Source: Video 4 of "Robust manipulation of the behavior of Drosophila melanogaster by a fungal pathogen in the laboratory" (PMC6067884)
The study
The authors infect laboratory Drosophila melanogaster (CantonS wild type) with a strain of the fungus Entomophthora muscae, called 'Berkeley', isolated from wild fruit flies, and describe the infection and what follows the death of the fly.

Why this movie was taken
It is part of the basic description of the fungus on the dead fly. The intersegmental membranes (thin cuticle between body segments) of one fresh cadaver killed by the fungus were filmed at 20x. Conidiophores are fungal structures that bear spores, called primary conidia. Single black-and-white panel, apparently transmitted light, with no fluorescent marker; the fly strain is not given in the caption. One image per minute for 222 min, at ambient temperature and humidity, played at 10 images per second; each image seems to be repeated about three times in the file. The printed clock (hours:minutes) runs from 04:10 to 07:51 h, counted from sunset (lights off). Scale bar 50 µm.

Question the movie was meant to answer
What, if anything, changes at the cadaver's surface over these hours, where, and with what timing?

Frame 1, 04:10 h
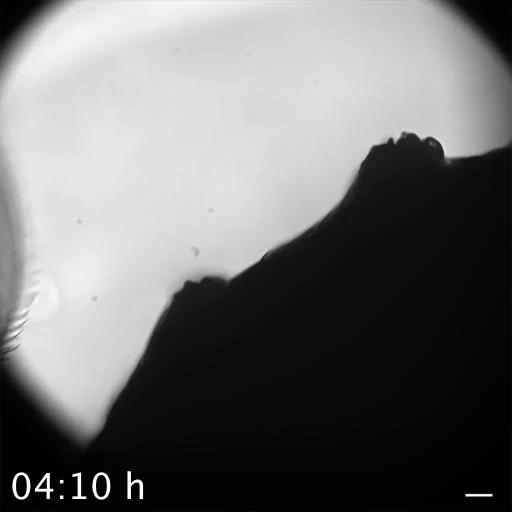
The system is a fly killed by a fungus that now has to leave the body to reach new hosts. From other work, *Entomophthora muscae* multiplies in the hemolymph, consumes the fat body and other tissues, and kills its host around sunset. Its cells then grow outward as conidiophores, each of which forms one multinucleate primary conidium at its tip and fires it off by turgor pressure. Hardened cuticle plates resist this growth, while the thin, flexible intersegmental membranes are the usual exits (PMC8588673). The movie tests where and when the fungus emerges after death.

At just over four hours after sunset, the cadaver is opaque to transmitted light, so only its outline is informative. Two patches interrupt the otherwise smooth cuticle profile, probably at successive intersegmental membranes. The upper one carries two broad lobes roughly 45–50 µm across, the outer one translucent inside, with a nub about 14 µm wide beside them. The nub is the right size for a single conidiophore tip; the broad lobes are probably membrane lifted by, or packed with, several. The lower patch is a flatter dome with a similar small knob on its far shoulder, perhaps at an earlier stage. From a single frame, folded membrane could look similar; growth would settle it. No stalks or recognisable attached conidia are visible, so the fungus appears to be at or just before the start of emergence.

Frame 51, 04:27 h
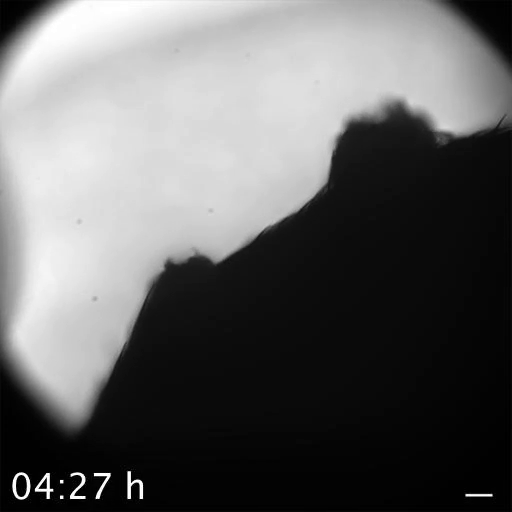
The fungus is probably pushing outward at the upper membrane, which bulges beyond the plates on either side. Over 17 minutes this patch broadens by roughly 40 µm, its crown rises perhaps 15 µm further above the neighbouring cuticle, and its flank steepens into a sharp step. The plate between the two patches barely changes length. Pressure from growing fungal cells stretching the soft membrane while stiff cuticle resists would fit this pattern, and passive folding now looks less likely. The change is gradual, with no sudden rupture.

The lower patch lifts too, though less evenly. Relative to the adjoining plate, the small knob on its far shoulder moves out by roughly 10–15 µm, close to the rise of the upper crown, while the dome beside the plate gains only about 6 µm. The fungus is therefore probably active at both sites, with the upper one spreading more.

The whole cadaver outline also shifts by about 45 µm, and bristles on the plates sharpen while the lobes blur. The abdomen may be swelling, but the body could simply be tilting or drifting, so only growth relative to neighbouring cuticle counts. Individual conidiophores cannot be resolved, and no conidia are recognisable.

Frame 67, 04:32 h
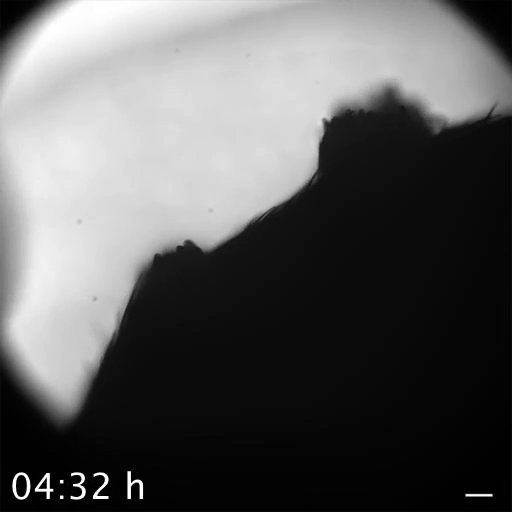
The fungus now looks as if it is emerging as many separate cells: blunt, rounded knobs, roughly 10–15 µm across, line the nearer margin of the upper patch and form a small cluster on the lower one. They are probably conidiophore tips, each driven outward by turgor and wall growth at its apex. This favours fungal tips already through the membrane over my earlier picture of fungal pressure merely stretching it.

The knobs need not be new. They become distinct within about a minute, along with nearby bristles, so a shift in focal plane is probably revealing them.

True growth over these five minutes is small. The whole cadaver edge moves outward by about 25 µm, but the lower cluster keeps nearly the same height above the adjoining plate, and the upper crown gains at most about 10 µm, close to the uncertainty from blur. The plates stay free of knobs, which supports soft membrane as the exit. No attached or discharged conidia are recognisable.

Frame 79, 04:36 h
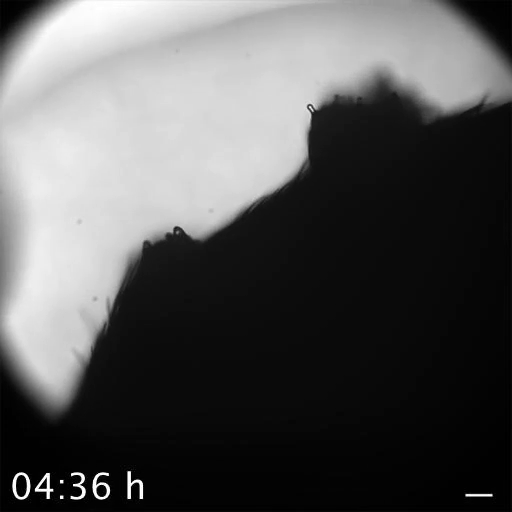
A single fungal cell at the near corner of the upper patch now projects freely as a blunt, parallel-sided finger. A stub at 04:32 h, it reaches about 15–20 µm long and 10 µm wide by 04:36 h. Its rounded end and translucent interior between dark walls fit a conidiophore rather than a tapering, solid-looking bristle, supporting the earlier reading of the knobs as conidiophore tips. Turgor is probably extending it as new wall is added at the apex. Growth could be a few micrometres per minute, though sharper focus may have revealed part of its length.

The lower patch grows as well. Its main knob rises steadily by about 5–9 µm over the neighbouring plate, depending on the reference used, and shows a clear interior; the knob on the far shoulder showed one from 04:33 h. These are therefore probably conidiophores too, lengthening at 1–2 µm per minute, although a slow roll of the cadaver could add to the rise. The neighbouring upper knobs blur, so whether they elongate is unknown.

The plates and both patches shift together by about 25–30 µm, which points to whole-cadaver movement rather than local emergence. The finger shows no swollen terminal spore, and no discharged conidia are visible.

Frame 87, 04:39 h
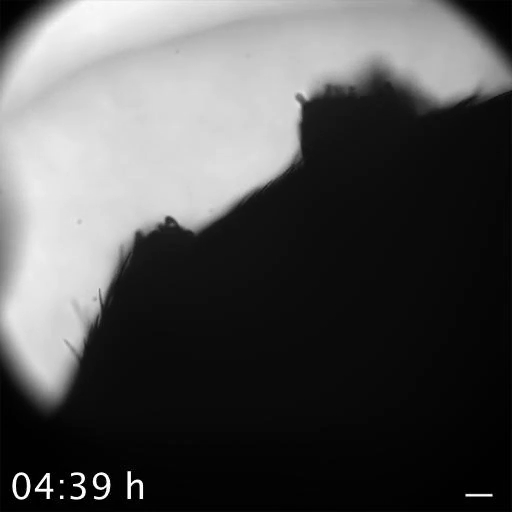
Conidiophores at both membranes are probably pushing further out, each driven by turgor and supplied with new wall at its tip. The lower cluster's main knob gains another 4–6 µm over the adjoining plate edge in three minutes, rising a little each minute. A rate of 1.5–2 µm per minute matches the minutes before and is plausible for tip growth, though tilting of the knob could contribute.

At the upper patch, the finger's tip moves about 10 µm further from the neighbouring plate edge. The finger itself lengthens by only a few micrometres, so the bulging membrane beneath probably supplies the rest. Its end looks rounder, but it is also blurring, so this cannot yet be called a developing conidium. The nearby knobs stand clearer of the patch, perhaps also elongating.

The plate between the patches keeps its length while the whole cadaver shifts by roughly 20 µm, so stiff cuticle still confines emergence to the membranes. No discharged conidia are recognisable.

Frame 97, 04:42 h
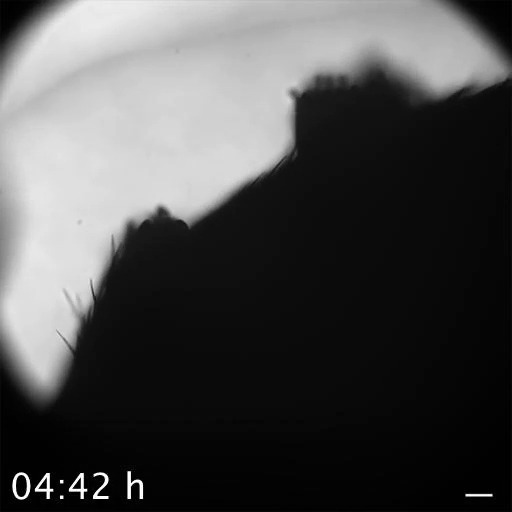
The fungus is probably still pressing out through the lower membrane, where two smooth, rounded domes now flank the main knob. The one beside the inter-patch plate, about 20 µm across, was only a sloping shoulder at 04:39 h and is already clear by 04:41 h. It could be new conidiophore tips, or soft membrane lifted by pressure below. It could equally be tissue rolling into focus, since the main knob and its clear interior blur as the domes and nearby bristles sharpen.

That knob keeps rising, by about 4 µm over the plate edge in three minutes. The pace, near 1.5 µm per minute, has changed little since 04:32 h, which fits continued tip growth better than a single jump in focus.

At the upper membrane, the corner finger blurs without lengthening. Its knobs look more separate but rise no further than the neighbouring plate, which moves with the whole cadaver by roughly 15–20 µm. Emergence remains confined to the two membranes, with no recognisable attached or discharged conidia.

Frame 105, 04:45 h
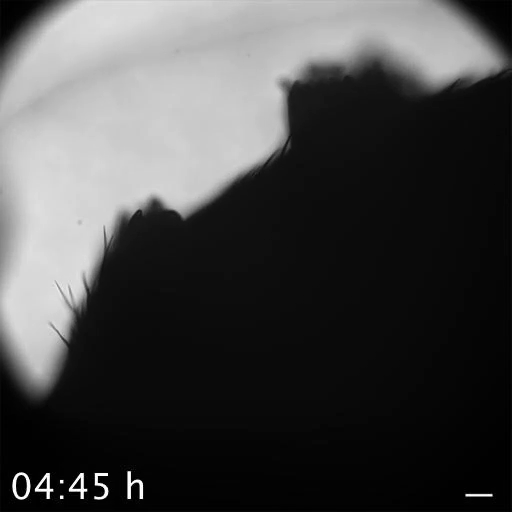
The fungus at the lower membrane now shows another probable conidiophore tip. The dome on the side away from the inter-patch plate was solid at 04:42 h, but by 04:45 h it ends in a blunt tip with a translucent interior between dark walls. Like the earlier finger, this fits a turgid, thin-walled fungal cell better than lifted membrane. The dome beside the plate stays broad and opaque, so it could still be membrane or packed tips.

Growth is slight. The main knob, both domes and the plate edge all move together by about 20 µm, and the knob gains only about 2–4 µm more, little above the uncertainty from blur but in line with its slow rise so far. At the upper patch, the finger and knobs blur while small, smooth bumps sharpen at the margin. The cadaver is probably tilting or rolling, bringing different tips into focus, so newly visible tips need not be newly emerged. No attached or discharged conidia are recognisable.

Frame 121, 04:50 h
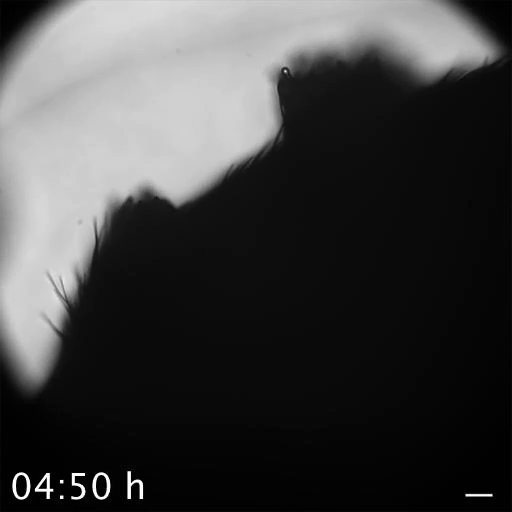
The fungus at the upper membrane now shows a rounded, clear tip at the near corner, probably another turgid conidiophore end. This cell was a small dark knob at 04:46 h, looked rounder by 04:47 h, and by 04:49 h shows a bright centre inside a dark rim, about 15 µm across. It is not the earlier finger, which remains blurred beside it. A rounded, fluid-filled cell would focus light this way. A liquid droplet would too, but here the dark rim runs on as a wall down into the patch and the bright interior tapers after it, which favours a cell. It is smaller than the primary conidia of *E. muscae* grown on another *Drosophila*, about 23 µm wide (PMC5847158), and no constricted neck is visible, so I would not yet call it a conidium.

The flank below it overhangs the plate edge by perhaps 5 µm more, possibly from continued pushing within. At the lower membrane, knob and plate edge move together by about 25 µm, so no net growth is measurable. The opaque dome now breaks into small bumps, slightly favouring packed tips over lifted membrane, although changing focus could explain it. No discharge is visible.

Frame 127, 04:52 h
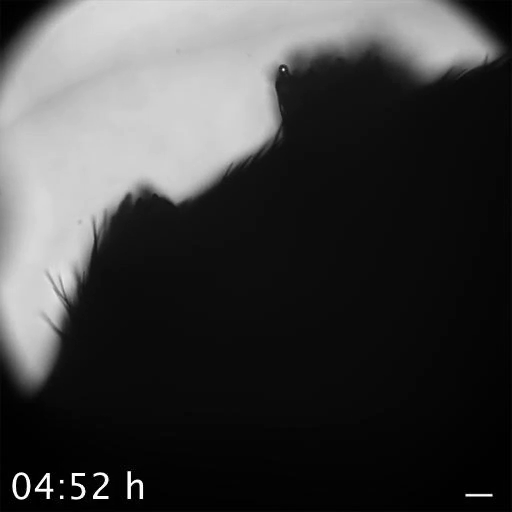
The fungus is probably still pressing the upper membrane outward. Its flank leans roughly 3–4 µm further over the adjoining plate edge in two minutes, continuing the slight overhang noted earlier and carrying the clear tip along. That fits slow, pressure-driven expansion of soft tissue beside stiff cuticle, though a small roll of the cadaver could do the same.

The tip itself widens slightly, from about 15 to 17 µm, while its bright centre and dark rim become more even. Swelling of the conidiophore end would fit, but a change this small could also come from focus.

At the lower membrane, the bumps separate into at least three blunt knobs with clefts between them, which further favours packed conidiophore tips over a smooth lifted membrane. They gain no measurable height over the plate edge, so they are probably being resolved rather than newly emerging. No attached or discharged conidia are recognisable.

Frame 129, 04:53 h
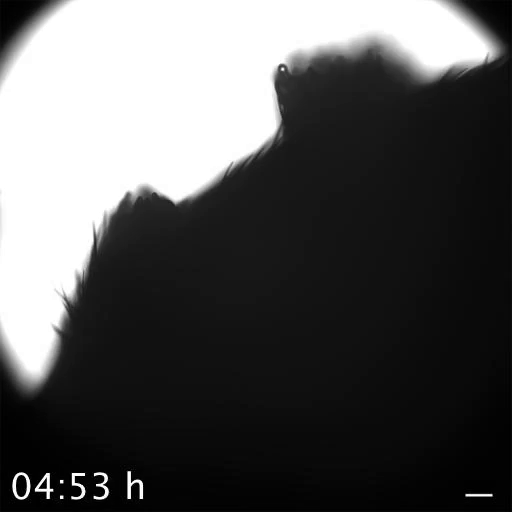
The fungus shows no measurable growth in this minute: the corner tip, the lower knobs and the adjoining plate edges keep their positions to within a few micrometres. The apparent change comes from brighter illumination or exposure, which makes thin bristles look shorter and would also trim the pale edges of fungal cells, so heights before and after it should not be compared directly.

The extra light does clarify how the emerging tissue is arranged. At the lower membrane, narrow, round-ended knobs with dark outlines stand in front of a paler, blurred mound. At the upper one, similar knobs lie within a broad, hazy fringe. Both patches therefore probably carry conidiophore tips at several depths, crowding around the curved membrane, with only one layer in focus. The haze could also include stretched membrane. The plates between remain free of knobs, and no attached or discharged conidia are recognisable, although small, faint ones could now be lost in the glare.

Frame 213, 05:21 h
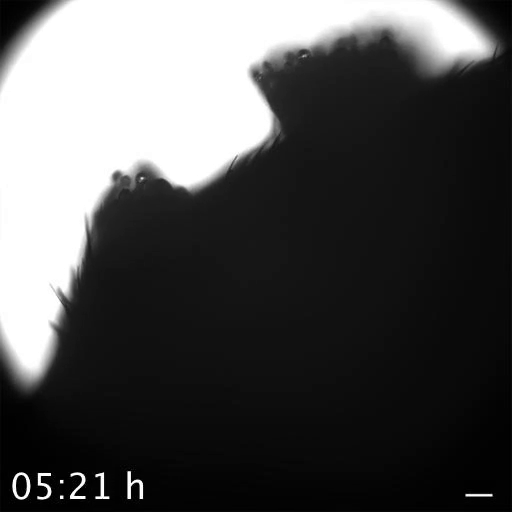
The fungus is now clearly growing out of the body, because both patches expand while the bristles of the plate between them shift only about 10 µm. The upper patch's leading corner overhangs the plate by about 10–15 µm at 04:53 h and by roughly 45–55 µm at 05:21 h. It advances gradually, at 1–1.5 µm per minute, and its crown gains perhaps 20 µm. The lower mound rises a similar amount and spreads about 30 µm over the plate margin, hiding part of it. This splaying fits a dense front of turgid conidiophores fanning out from each membrane, and is too large for the roll of the cadaver I allowed for earlier.

The fungus is also making its first probable conidia. On the far side of the lower patch, a bud appears on a broad conidiophore at about 05:05–05:07 h, roughly 10–12 µm wide, and a pale constriction below it shows by 05:11 h. It swells steadily to about 20–22 µm by 05:19 h. That fits cytoplasm being pushed through a narrow neck into a single tip spore, as known for this fungus (PMC8588673). The clear tip at the upper corner also swells, to roughly 20 µm by 05:02 h, and more rounded bodies line the crown. Liquid droplets would not sit on stalks in this way. No discharge is recognisable.

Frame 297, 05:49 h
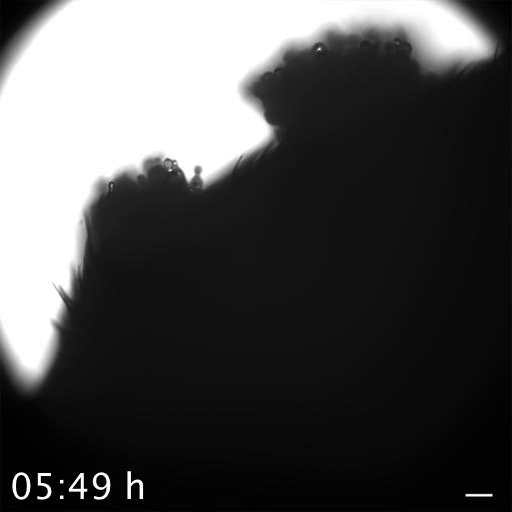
The fungus has now probably begun firing its conidia. On the far side of the lower membrane, the first bud's conidium stays about 22–24 µm across on a narrow neck and develops a pointed free end from 05:23 h, fitting the bell shape known for *E. muscae* primary conidia. It waits some twenty minutes at full size, then is gone in the single minute after 05:43 h, 38 minutes after budding. Its neighbours keep their focus and place, so it really left. A rounded head beside it vanished in the same way between 05:31 and 05:32 h, and a bright-centred one by 05:37 h. Turgor-driven discharge fits best, because flight is far too fast to catch at one image per minute, though detachment remains possible.

New spores start meanwhile. On the main mound, a bud appears at about 05:29 h and a second beside it at about 05:43 h. Beside the inter-patch plate, the pointed tip of a low conidiophore narrows at 05:41 h, rises about 14 µm in ten minutes and by 05:49 h carries a round head about 13 µm across. These are probably conidiophores moving their contents into young conidia.

The upper front overhangs only about 10–15 µm further and knobs appear down its flank, while the plate between stays bare.

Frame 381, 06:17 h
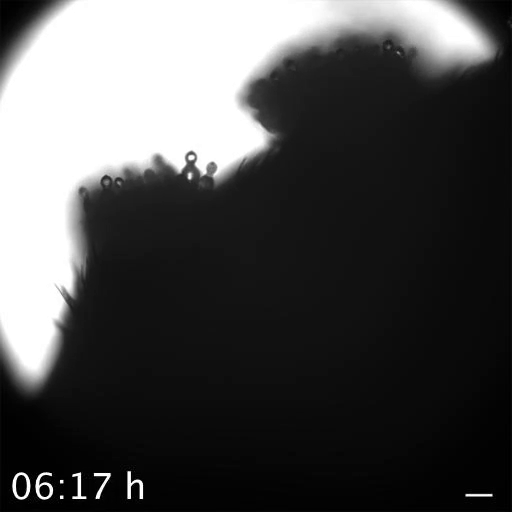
The fungus is probably firing conidia while others fill on neighbouring conidiophores. At the lower membrane, two rounded heads stand side by side at 06:03 h. The one budded at about 05:29 h is gone between 06:06 and 06:07 h, together with the dark conidiophore that carried it, and a paler clump beside it drops by 06:09 h. Discharge with prompt collapse of the emptied cell would fit. A blurred head beyond them and a necked one on the far corner of the upper crown are lost in one minute, between 06:02 and 06:03 h.

The surviving cell now shows its architecture clearly: a head joined by a neck to a wider conidiophore. Its bud grew from about 13 µm at 05:47 h to 22–23 µm by 06:01 h and then barely changes, so filling gives way to a pause. A far-side bud follows the same course, from about 13 µm at 05:49 h to 22–23 µm by 06:05 h, and another begins beside it by 06:14 h. The stalked cell beside the plate fills more slowly, from about 13 to 18 µm wide. Each conidiophore thus seems to run its own schedule.

At the upper membrane, outward spread is slight, and a far-corner head disappears at 06:17 h. The plates stay bare, and no airborne conidium is recognisable.

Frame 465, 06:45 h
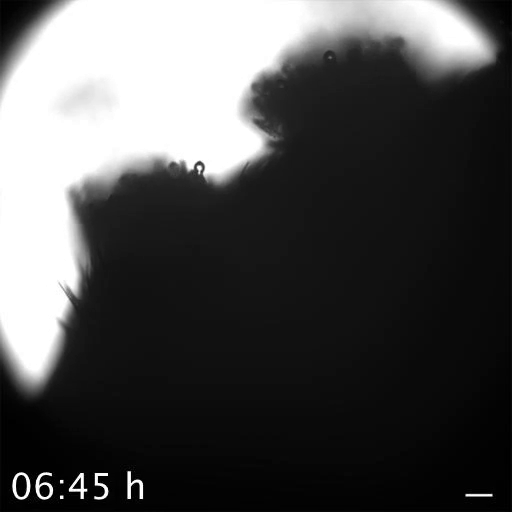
The fungus is firing conidia, probably, and the emptied conidiophores collapse almost at once. The stalked cell beside the plate is intact at 06:17 h; by 06:18 h its head is gone and its conidiophore is a low dark stump, flat by 06:19 h. The tall head goes between 06:21 and 06:22 h, and its wide conidiophore goes in the same image. Loss of pressurised cytoplasm with the shot would deflate the cell this way, although the shot itself is not caught. Both had budded at 05:41–05:43 h, some 37–39 minutes earlier.

Almost where the tall cell stood, probably on a neighbour it had hidden, a bud roughly 10 µm across is exposed at 06:22 h and swells steadily to about 20 µm by 06:45 h. Its clear interior continues through an open neck, as expected if turgor pushes cytoplasm, and from other work nuclei, into a young conidium. Filling thus takes tens of minutes, whereas each loss fits within a single minute.

Far-side heads also disappear: a pointed one by 06:21 h, the others at 06:36 and 06:40 h as focus there worsens. Upper crown bodies turn over without further outward spread, so emergence may have given way to sporulation. A blurred deposit growing in the clear field from about 06:21 h could be landed spores or condensation.

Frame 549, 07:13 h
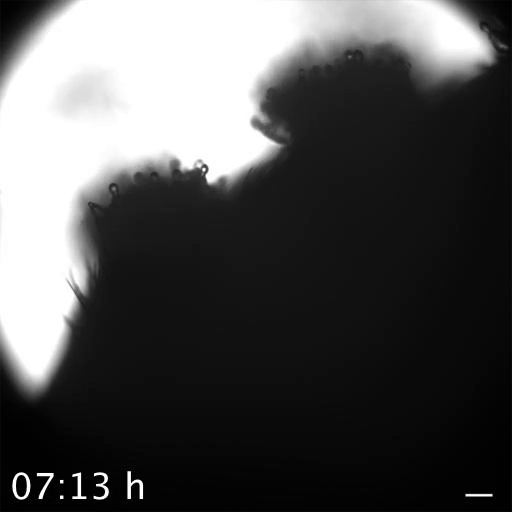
The fungus is still cycling through its conidia, with different conidiophores growing spores as others lose theirs. At the lower membrane, the conidium followed earlier reaches about 22 µm at 06:48 h and keeps that size until 07:01 h, then is gone by 07:02 h. During this pause its keyhole-shaped interior rounds off and the opening at its base narrows. That fits the closing of the septum that, from other work, lets pressure build before the shot (PMC8588673). Two smaller heads then stand almost in its place. Both were already beside it, one as a stalk at 06:45 h and one as a nub at its neck by 06:57 h, so they are neighbours rather than regrown spores. A larger blurred head nearby is lost between 06:57 and 06:58 h.

On the far side, a bud about 10 µm across at 07:00 h reaches about 19 µm by 07:12 h and gains a neck. It is still smaller than the full-sized conidium just lost, so filling may not be over. Nearby, a tapered finger, probably a conidiophore, projects by 07:13 h, so emergence may not have stopped. Beyond the next plate, a long stalked cell comes into view, suggesting a third exit site.

The upper crown also exchanges heads, but shows no net spread beyond the cadaver's roughly 15–20 µm drift. The inter-patch plate stays largely bare. The blurred deposit spreads slightly, its origin still unresolved.

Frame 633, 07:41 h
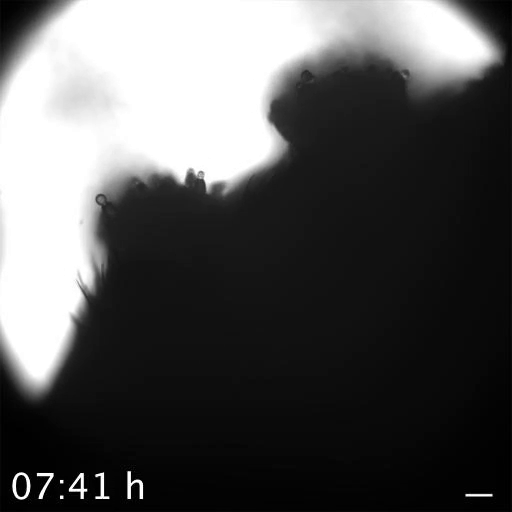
The fungus probably completes another round of spore formation and loss. On the far side of the lower membrane, the tapered finger forms a rounded tip by 07:22 h that swells to about 23 µm by 07:41 h, supporting the earlier guess that it was a conidiophore. Its neighbour, about 20 µm across at 07:14 h, reaches 22–23 µm by 07:24 h, pauses some 13 minutes and is gone between 07:36 and 07:37 h, nearly 40 minutes after budding. A head nearest the inter-patch plate goes in the same minute and a bright-centred one by 07:39 h. Heads close by stay in place, so tilt is unlikely and discharge fits. Two stalks behind them now carry buds about 10 µm across, probably on neighbouring conidiophores.

Beyond the next plate, a single stalked cell with a conidiophore over 50 µm long and a 16 µm head wrinkles and pales at 07:28 h, loses its head by 07:31 h and is gone at 07:32 h. This shows a conidiophore collapsing, though its small head suggests failure rather than a normal shot.

At the upper corner, a projecting mass roughly 70 µm long, tipped by a small knob, disappears between 07:26 and 07:27 h without matching cadaver movement. Conidiophores probably collapsed or detached there. The haze broadens but stays put as the cadaver drifts, suggesting material on a nearby surface, either landed spores or condensation.

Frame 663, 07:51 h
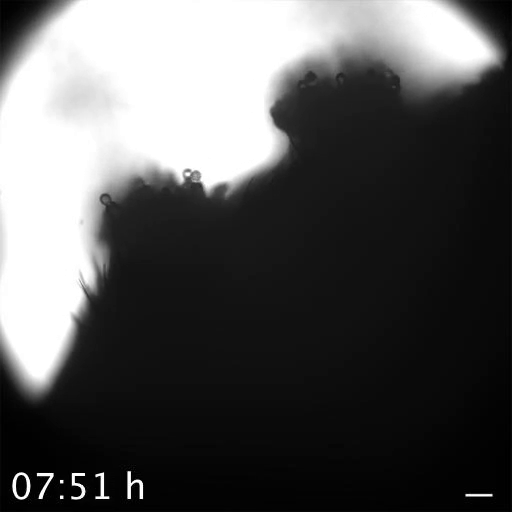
The fungus is still filling and probably shedding conidia at the end of the recording, nearly eight hours after sunset. At the lower membrane, the two small heads near the inter-patch plate swell gradually from about 10–11 to 18–19 µm in ten minutes, probably as turgor moves cytoplasm out of each conidiophore. They are still short of the 22–24 µm reached by earlier conidia, so filling is not complete. Between 07:49 and 07:51 h the nearer head shifts about 10 µm toward its partner, against the cadaver's drift; its conidiophore may be bending or losing support, but neither head is lost. The far-side conidium stays near 23 µm, consistent with a pause before release; it has been there about 30 minutes, less than the lifetime of those that vanished.

At the upper crown, a dark bump becomes a clear-centred head by 07:48 h, through growth or focus. A far-corner head disappears between 07:49 and 07:50 h, leaving two darker bodies beside its place, which fits discharge or detachment.

Neither patch spreads further and the plate stays bare, so sporulation remains confined to the membranes and asynchronous. No shot is caught, and the haze remains unexplained.

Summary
The fungus uses the dead fly as a food store and launch platform. From other work, turgor drives conidiophores out through the cuticle, fills one primary conidium at each tip and fires it.

From 04:10 h, lobes and small knobs interrupt the cadaver's outline at two sites, probably successive intersegmental membranes. By 04:36 h a blunt, clear-centred finger marks a probable conidiophore, and a knob on the lower patch rises at 1–2 µm per minute, although focus and whole-body drift blur early growth. Between 04:53 and 05:21 h both fungal fronts clearly expand, the upper one coming to overhang the plate by about 50 µm. A bud seen from about 05:05 h fills into a necked, pointed conidium that vanishes between 05:43 and 05:44 h. The first sudden loss, of its neighbour, comes at 05:32 h.

From then until 07:51 h, sporulation is asynchronous: heads swell to 22–24 µm, pause and vanish within a minute, often with their conidiophore, while neighbours form others. Discharge followed by collapse of the emptied cell is the likeliest cause, but no shot is caught. Spreading largely stops after about 06:17 h.

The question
The movie answers partly. It shows clearly that fungal growth is localised: both fronts grow at the presumed membranes, while the plate between stays largely free of knobs and is only overhung. The frames at 04:10, 04:36 and 04:52 h show early emergence; 05:21 h shows definite expansion and a filling bud; 05:23–05:43 h shows the first convincing conidium; 06:17 h shows head, neck and conidiophore; 06:18 h shows a conidiophore collapsed after its spore left; and 07:51 h shows sporulation continuing. Emergence onset is missed because lobes exist at the start, and the end is not reached. Discharge is inferred from disappearances, but the timing agrees with a companion recording of other cadavers in this study, where spores begin landing nearby between about 04:40 and 05:25 h. It is one cadaver seen in profile, with drift, changing focus and brighter illumination after 04:52 h.

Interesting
1. Conidia seem to keep a common schedule. Seven followed at the lower membrane took about 36–40 minutes from first bud to loss, one of these a minimum: roughly 15–25 minutes of filling, then, in the five measured, a pause of about 13–20 minutes. Closing the septum and rebuilding pressure behind it (PMC8588673) could set the pause. Confidence is fairly high for the duration in this cadaver, low for its cause. High-speed imaging with wall and nuclear dyes, under altered humidity, would test it.

2. New heads repeatedly appear almost where others were lost, but where this could be followed they belonged to neighbours already present, and several emptied conidiophores collapsed within a minute. Staggered neighbours could prolong spore release and clear firing paths. Confidence is high for turnover, low for function. Three-dimensional tracking of individual conidiophores could show whether each fires once and whether collapse frees its neighbours.

3. The fronts splay over the plate, roughly halving its visible length by 06:17 h, and the upper corner loses a mass about 70 µm long between 07:26 and 07:27 h. Crowding may fan conidiophores outward, aiming spores widely but weakening support at the edge. Confidence is high for the overhang, low for its cause. Side-view imaging with spore traps would relate conidiophore angle to where spores land.

